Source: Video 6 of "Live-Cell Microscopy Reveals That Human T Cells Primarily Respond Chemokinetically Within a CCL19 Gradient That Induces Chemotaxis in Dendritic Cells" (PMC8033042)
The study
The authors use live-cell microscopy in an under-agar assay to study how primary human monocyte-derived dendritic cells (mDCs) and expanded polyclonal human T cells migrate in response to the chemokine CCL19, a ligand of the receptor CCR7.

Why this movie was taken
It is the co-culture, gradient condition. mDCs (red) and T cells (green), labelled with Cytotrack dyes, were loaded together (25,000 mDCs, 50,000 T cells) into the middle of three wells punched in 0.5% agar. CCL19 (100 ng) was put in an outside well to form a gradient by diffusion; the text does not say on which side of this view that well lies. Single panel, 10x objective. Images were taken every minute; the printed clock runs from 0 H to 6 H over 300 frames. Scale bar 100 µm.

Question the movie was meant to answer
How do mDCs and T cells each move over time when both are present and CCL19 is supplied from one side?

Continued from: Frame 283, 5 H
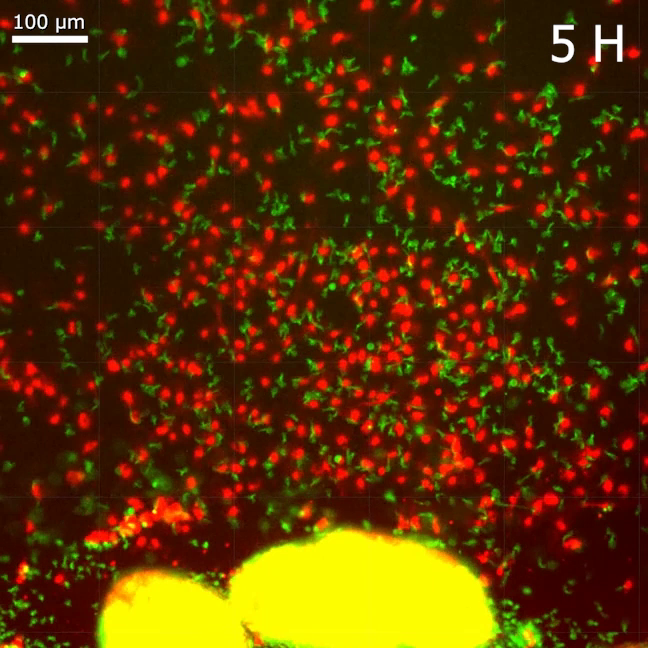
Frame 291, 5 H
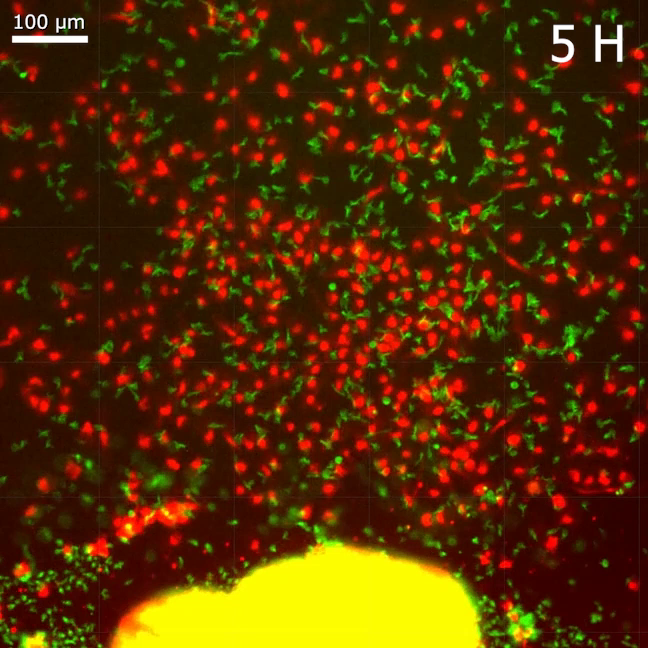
The two source masses now join into one continuous body. The deep cleft between them persists for most of this roughly 10-minute interval, then closes within two or three minutes, leaving a shallow notch. At the same time the tops of both masses sink by about 20 µm, and the central mass's far end draws in by a similar amount. Flattening of loosely anchored cells into each other probably drives this more than crawling. Cell-cell adhesion may help, and loss of stacked cells could look alike.

The dendritic-cell wave continues independently but slowly: its cells gain only about 15 µm, near 1.6 µm per minute, roughly half their pace at two to three hours. Within its rear, a tight dendritic-cell group keeps nearly the same place, so guidance does not move every cell equally.

The loose ring of T cells disperses, supporting transient contact, while a compact T-cell knot forms at the wave's flank. Several round T cells stay fixed. Another appears late and then holds still, having either stopped crawling or been uncovered.

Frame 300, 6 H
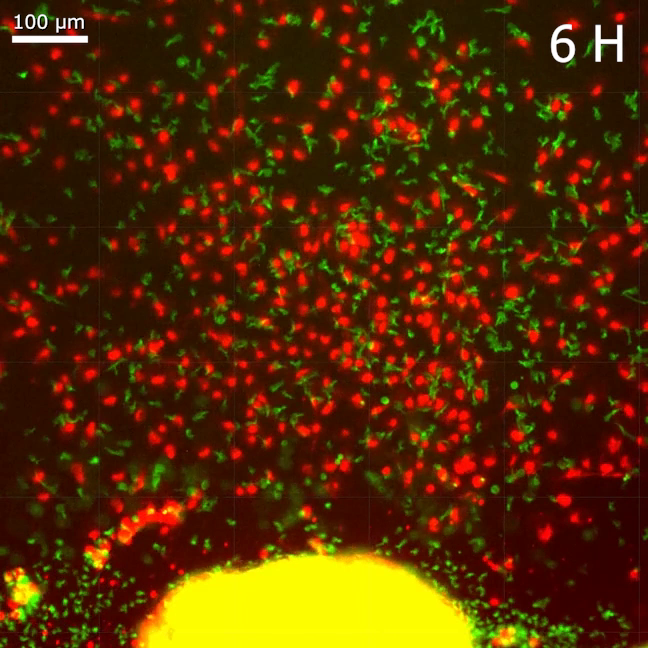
The fused source is rounding into one compact body while dendritic cells keep leaving its vicinity. The last notch disappears over roughly 10 minutes, the end formed by the former side mass draws in about 30 µm and the top sinks about 10 µm. Cohesion with settling probably smooths it, though loss of stacked cells could contribute. Small round T cells lie exposed along both flanks, again mostly left behind. The mixed strand narrows into a curved band but stays separate.

The strip ahead of the source thins further, so departure still outpaces release. Within the wave, several dendritic cells gather into a tight group during the last few minutes, while the group at the rear still lags: neighbours can evidently slow or converge. T cells briefly form a line, then disperse, and more than ten round ones stay fixed through the wave.

At six hours, dendritic cells still drift outward at about 1.6 µm per minute, slower and less directed than at two to three hours, and T cells are faster step by step but nearly random in heading. This fits CCR7 guidance that is weakening, although some of the remaining outward bias could be dispersal from the source.

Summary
Mature dendritic cells and T cells start in shared, dense masses, where CCL19 acting through CCR7 is expected to polarise actin and drive amoeboid crawling. At 0 H nearly all cells are in the masses and the field ahead is empty. Within the first hour a few dendritic cells polarise and leave at 5-6 µm per minute, followed by T cells. By 2 H T cells are scattered mostly ahead of a dendritic-cell front whose cells move outward at about 3 µm per minute; one T cell reached about 14. By 4 H dendritic cells span the view and T cells are mixed among them, touching them briefly and regrouping. After 3 H the dendritic cells slow, to about 2.5 µm per minute near 4 H and 1.6 by 6 H, and hold their outward course less well. The strip beside the source thins as departure outpaces release, and more round T cells stop within the wave. The source masses separate, slide and fuse into one compact body, leaving small round T cells behind. Those slides far outpace crawling, so they probably reflect settling or drift.

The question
The movie answers most of this. Dendritic cells move as a persistent outward wave that weakens late: on a scale where 1 is straight outward and 0 is random, tracked cells score about 0.8-0.85 during the first three hours and about 0.6 in the last. T cells step about twice as fast, near 8 against 4 µm per minute when sparse, but turn more, so their net outward progress is no greater; their score falls from about 0.5 to 0.2. The paper's other movies help with cause. Dendritic cells in the uniform-CCL19 co-culture start almost as directed, while leaving their crowded source, but fall to about 0.35 in the third hour and 0.25 by the end; without chemokine they score only 0.1-0.3. A gradient therefore best explains the long outward course here, with dispersal adding early. A dextran movie of the same assay is brighter away from the source, so the CCL19 well probably lies on that side, although dextran and CCL19 gradients can differ in shape (PMC9234131). Whether either type changes the other's movement stays open: the T-cell-only gradient movie shows roughly fifty T cells in the field at 6 H, against several hundred here, but its loading may differ.

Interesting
1. The dendritic-cell wave slows to about half its pace after 3 H. I am confident of the slowing, and dendritic cells in the dextran gradient movie slow too. The relative slope of that dextran falls with time, so a flattening gradient is a likely cause, but CCR7 desensitisation and crowding also fit. Cells can take up CCL19 with CCR7, degrade the ligand and recycle the receptor (PMC6321256), so they might reshape the gradient themselves. Fluorescent CCL19, or a fresh dose at 4 H, would test this.

2. T cells repeatedly form chains, knots and a ring near dendritic cells, then disperse within a few frames. T cells crowd together about twice as often as when their positions are randomly jittered, and sit close to dendritic cells slightly more often, so the grouping probably exceeds chance, although shared paths or one long cell counted twice could inflate it. Blocking LFA-1/ICAM-1 would test for adhesion.

3. Small round T cells remain where the masses withdraw, clearest at 6 H, and round fixed T cells within the wave rise from one or two at 2 H to more than ten by 5-6 H. I am confident they stop or stay behind, but not why: they may have low CCR7, be dead, or have been inactivated by crowding. More T cells are also present by then. Viability dye and CCR7 staining, then replating at low density, would distinguish these.

